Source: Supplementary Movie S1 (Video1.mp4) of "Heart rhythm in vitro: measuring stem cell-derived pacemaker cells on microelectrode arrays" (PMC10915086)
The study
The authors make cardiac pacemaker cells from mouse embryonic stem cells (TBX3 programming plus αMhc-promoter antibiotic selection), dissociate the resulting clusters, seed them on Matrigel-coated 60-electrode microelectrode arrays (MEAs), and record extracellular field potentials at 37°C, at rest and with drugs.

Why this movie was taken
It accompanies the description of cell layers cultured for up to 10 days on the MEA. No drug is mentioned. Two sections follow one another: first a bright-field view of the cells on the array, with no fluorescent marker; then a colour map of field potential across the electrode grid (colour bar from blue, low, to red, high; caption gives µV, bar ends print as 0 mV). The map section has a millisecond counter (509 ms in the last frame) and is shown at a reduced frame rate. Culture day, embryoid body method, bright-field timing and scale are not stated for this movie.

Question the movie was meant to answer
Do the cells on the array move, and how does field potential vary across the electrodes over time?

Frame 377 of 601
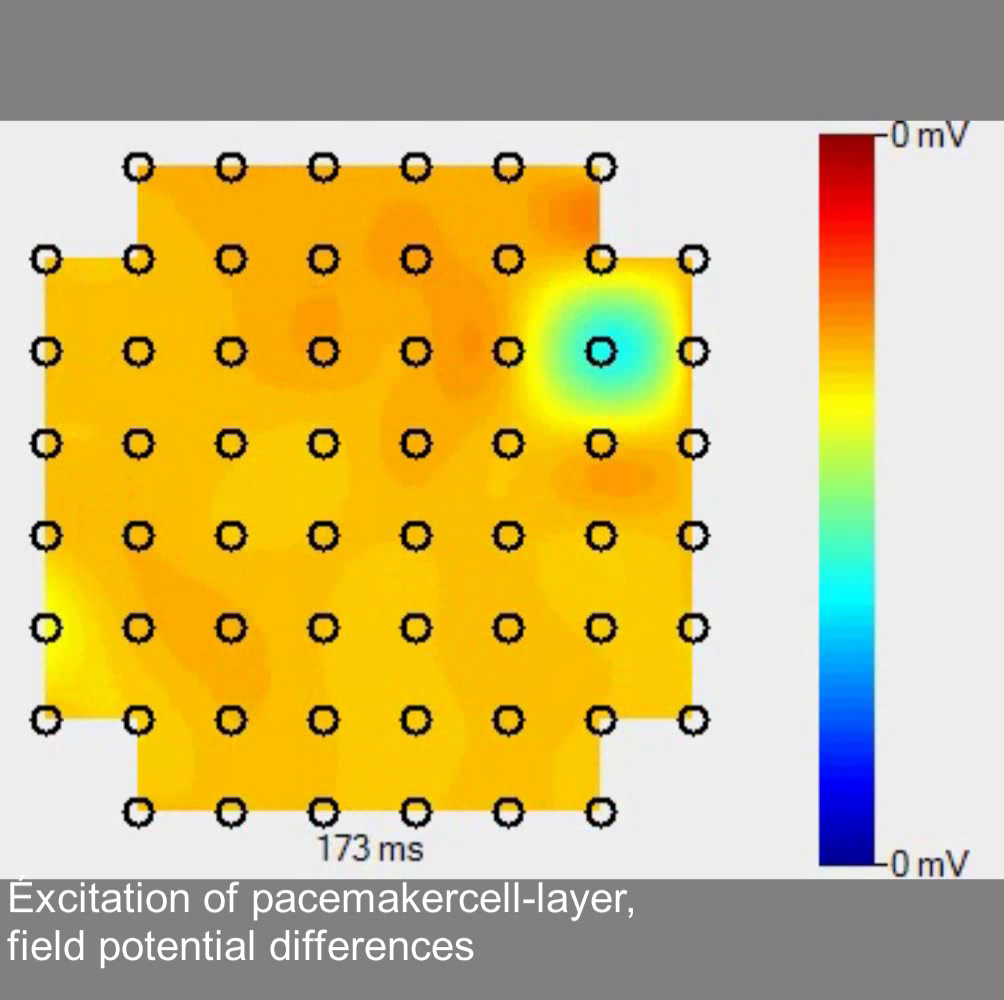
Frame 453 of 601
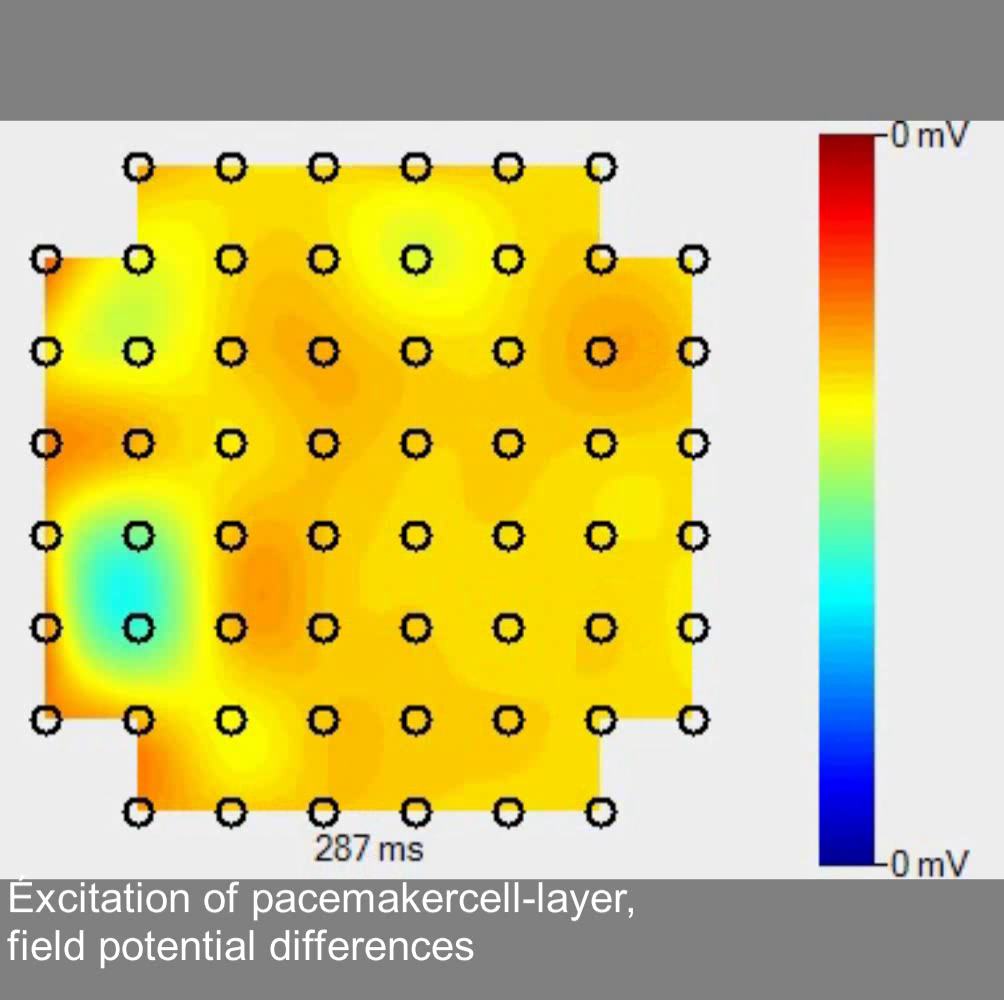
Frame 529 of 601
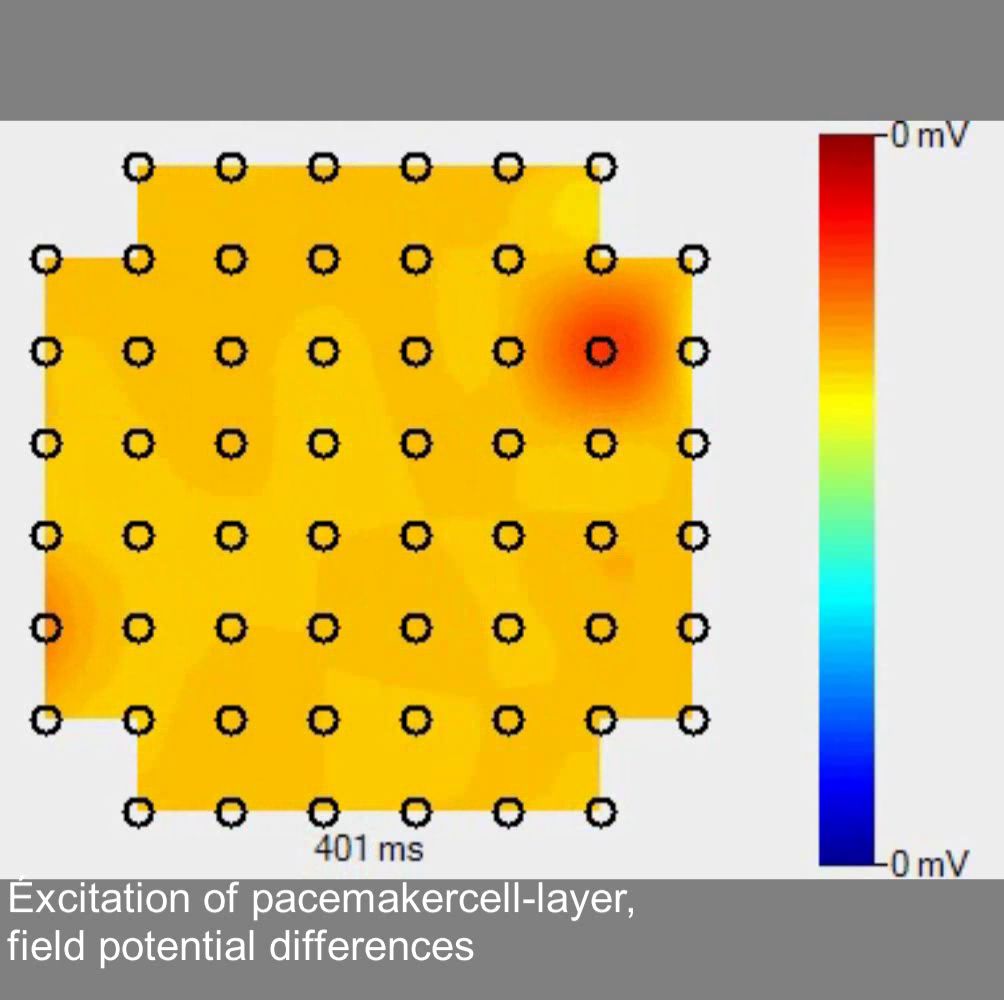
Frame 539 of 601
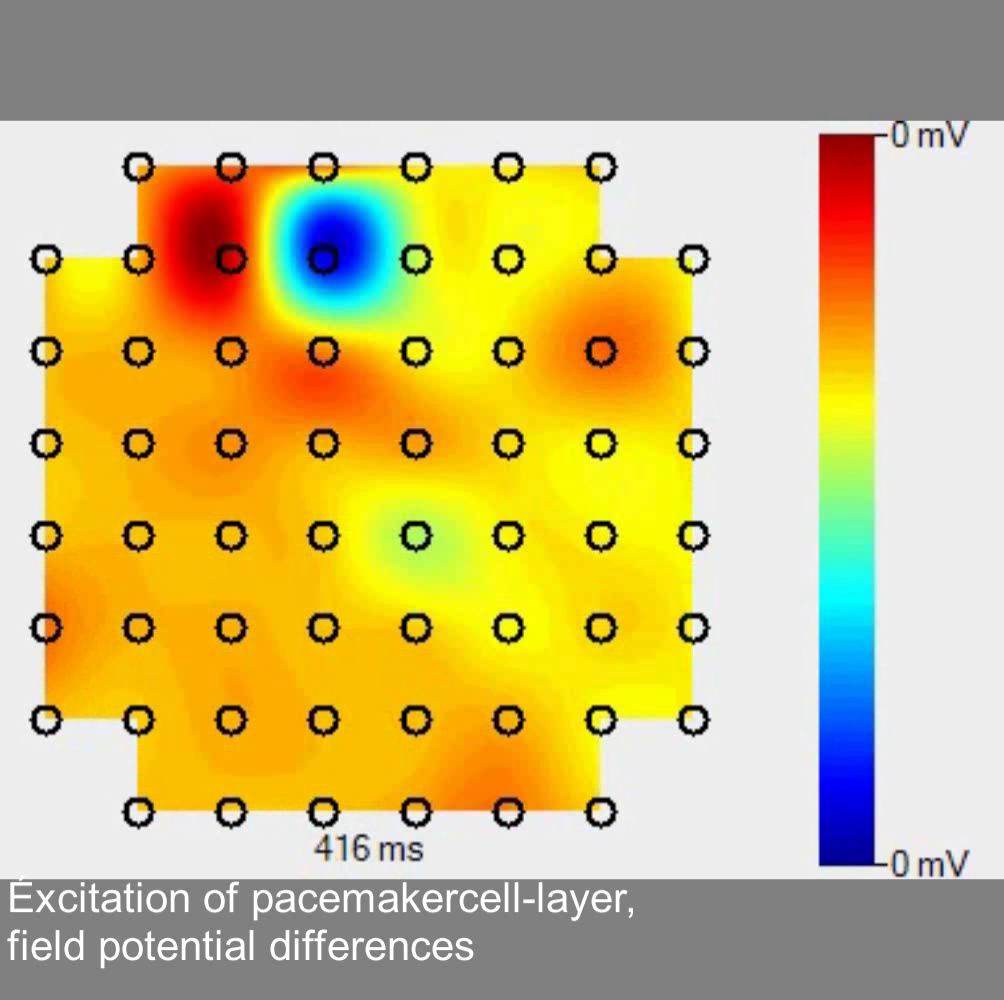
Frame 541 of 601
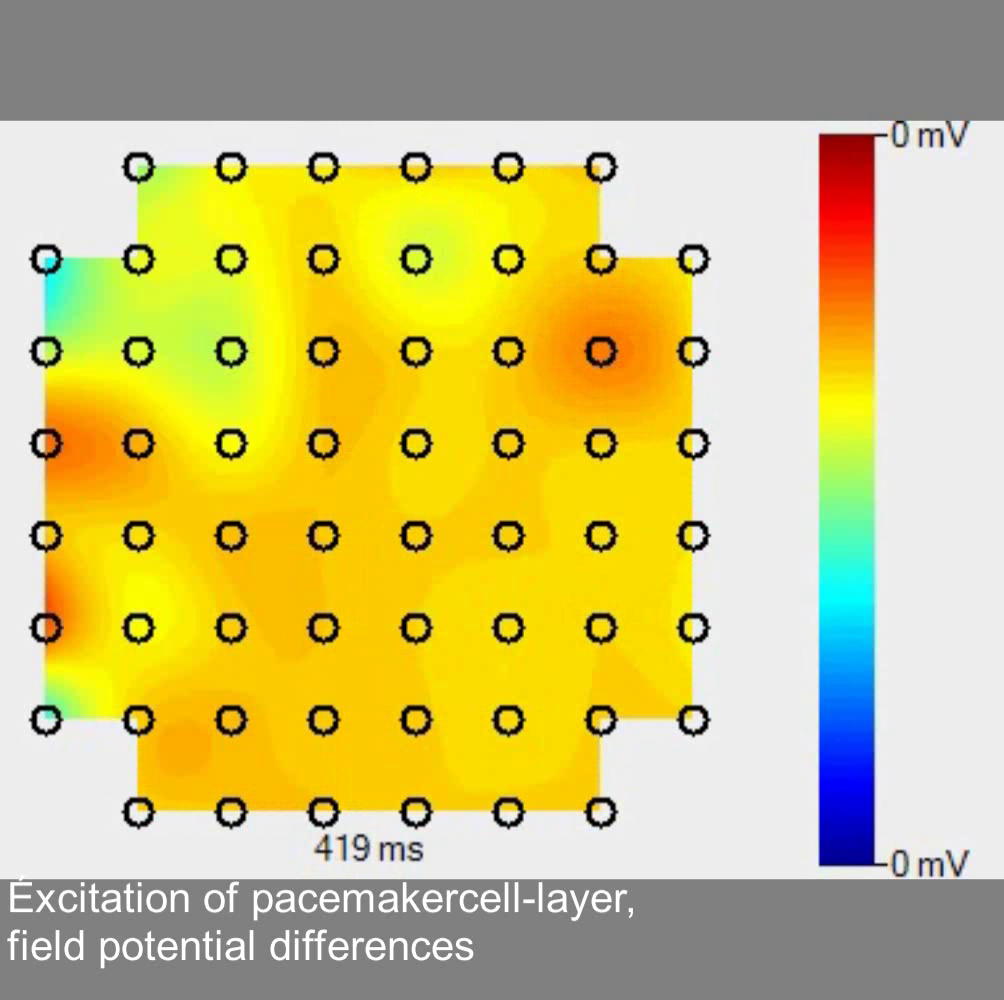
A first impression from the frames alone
The three waves may be one repeated path caught at different phases. Seen: with columns counted from the map's left, the deepest negativity is at column 4 (row 2) at 416 ms, column 3 (row 4) at 149 ms, column 2 (rows 5-6) at 287 ms, and shallow negativity is at columns 1-2 at 419 ms. The front is slanted: in the wave caught earliest in phase (416 ms) a bottom-edge site is still positive, and in the 149 ms map sites near it are negative. Inference: ordered by phase, the snapshots look like successive moments of one slanted front, so the changing 'deepest electrode' need not mean a changing route. If so, beats can be interleaved to resolve conduction more finely than the 3 ms step, and the interval shortening from about 137 to 131 ms could be a real acceleration of the driving region. Against a fully fixed route, the rows of deepest signal also differ, so small path changes remain possible.

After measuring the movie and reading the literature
Three waves fit one path, unevenly timed
Three electrical waves in one layer of lab-made pacemaker cells look different mainly because the map shows a wave of about 7 ms only every 3 ms; at 24 of the 25 electrodes that could be tested one shared right-to-left timing fits all three, and the second gap between waves was about 4 to 8 ms shorter than the first.

What is missing comes first. The deciding test, activation times from the 10 kHz traces over many beats, cannot be run, and there is no second movie. The evidence is three waves and two intervals in one recording, with no usable electrode in the lower-left quadrant.

Each wave seems deepest at a different electrode, which could be read as a wandering route. The first reader suspected one route caught at different moments. The stated sites are right: row 2 col 4 at 416 ms, row 4 col 3 at 149 ms, rows 5-6 col 2 at 287 ms. Frames the reader lacked show all three waves entering on the right; 416 ms is therefore not the earliest phase.

I noted the 3 ms bin in which each electrode turned negative. Twenty-five of 60 do so in all three waves. One shared timing fits 24 of those 25; the exception, (2,1), flickers between waves. Among the 24, 329 electrode pairs keep their order and none reverses. At looser thresholds 26 of 28 fit. Rotating a beat by 180 degrees or reversing it breaks the fit. Mirroring it top to bottom hardly does, so the test sees left-right order far better than up-down order. Smooth tilts of 1.5-2 ms pass about half the time, and beat C alone fits a different direction. A modest change of slant between beats is not excluded. I therefore call the interpretation partly supported: a coarse common route, not a fixed one.

The interval change is firmer. The counter steps by exactly 3 ms in 150 of 150 frames. The fit gives 135.5-137.75 then 129.5-131.75 ms, and equal intervals fit at most 10 of 24 electrodes. The cause is untested, and the size is ordinary: isolated mouse sinoatrial tissue has an RMSSD of 9.3 ms.

The paper's day-9 map runs in the same direction, and its baseline rates agree. I found no comparison of successive beats in the text read or in Figs 4-6; Supplementary Figs S1 and S3 would not display. The nearest paper I opened compares maps beat by beat in murine ventricular cultures, where origins switch often. What is left as new is one small example in pacemaker cells.

Side point: the front needs 0.5-1.05 ms per electrode, faster than reported velocities if spacing is 100 um, and Fig 4A, apparently the same chip, runs the other way. Array type and day are not given for the movie, so this stays open.

The practical lesson: the deepest electrode in this movie should not be read as a change of route.

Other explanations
1. Common direction plus a small beat-to-beat tilt or origin shift (1-3 ms across the array). For: beat C's plane fit differs; smooth tilts of 1-3 ms pass 40-80% of simulations. Against: the joint fit needs no shift. Not excluded; 0.35.
2. Clearly different routes each beat. For: different deepest sites. Against: all three enter from the right; 0 discordant pairs; reversed beat fits only about 12/23. 0.07.
3. Equal intervals, difference from 3 ms sampling. Against: equal intervals fit at most 10/24. 0.04. If the route itself shifted by several ms this bound would loosen.
4. Dropped frames or counter error. Against: 150 of 150 readings step by 3 ms and no two map frames are identical. The counter is printed by the software and was not checked against raw data. 0.03.
5. Slow deflections at (3,7) and (6,1) mistaken for waves. Against: neither qualifies for the fit. 0.01.

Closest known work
Nearest: PMC9541716 (opened), murine ventricular monolayers on MEAs, with per-beat activation maps, slowness vectors and interval series. Same: comparing route and interval beat by beat. Differs: cell type; there origins switch often and larger intervals go with larger pattern changes. Left as new here: only that three waves in one pacemaker-cell layer share a coarse route across unequal intervals.
PMC10915086 (source, opened): same direction at day 9; no beat comparison found.
PMC7928380 (opened): isolated mouse sinoatrial tissue, interval 188 ms, RMSSD 9.3 ms (5.4-21.1); a 4-8 ms change is ordinary.
PMC9135279 (opened): Cardio PyMEA, beat-by-beat pacemaker location with stable periods between moves.
PMC6773847 (search result only): beat rate variability in human stem cell cardiomyocytes.
A search on interleaving beats to gain time resolution returned only cardiac MRI papers, none opened.

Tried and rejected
Per-beat plane fits: too loose to compare directions, and beat C differs. In-between file frames: not available. Interval variation from the Fig 4C trace: too coarse. Equal intervals: rejected. Correction to my first version: re-admitting (6,1) and (3,7) was no test, because they never qualify; of the hand-excluded electrodes only (2,1) qualifies, and it fails.

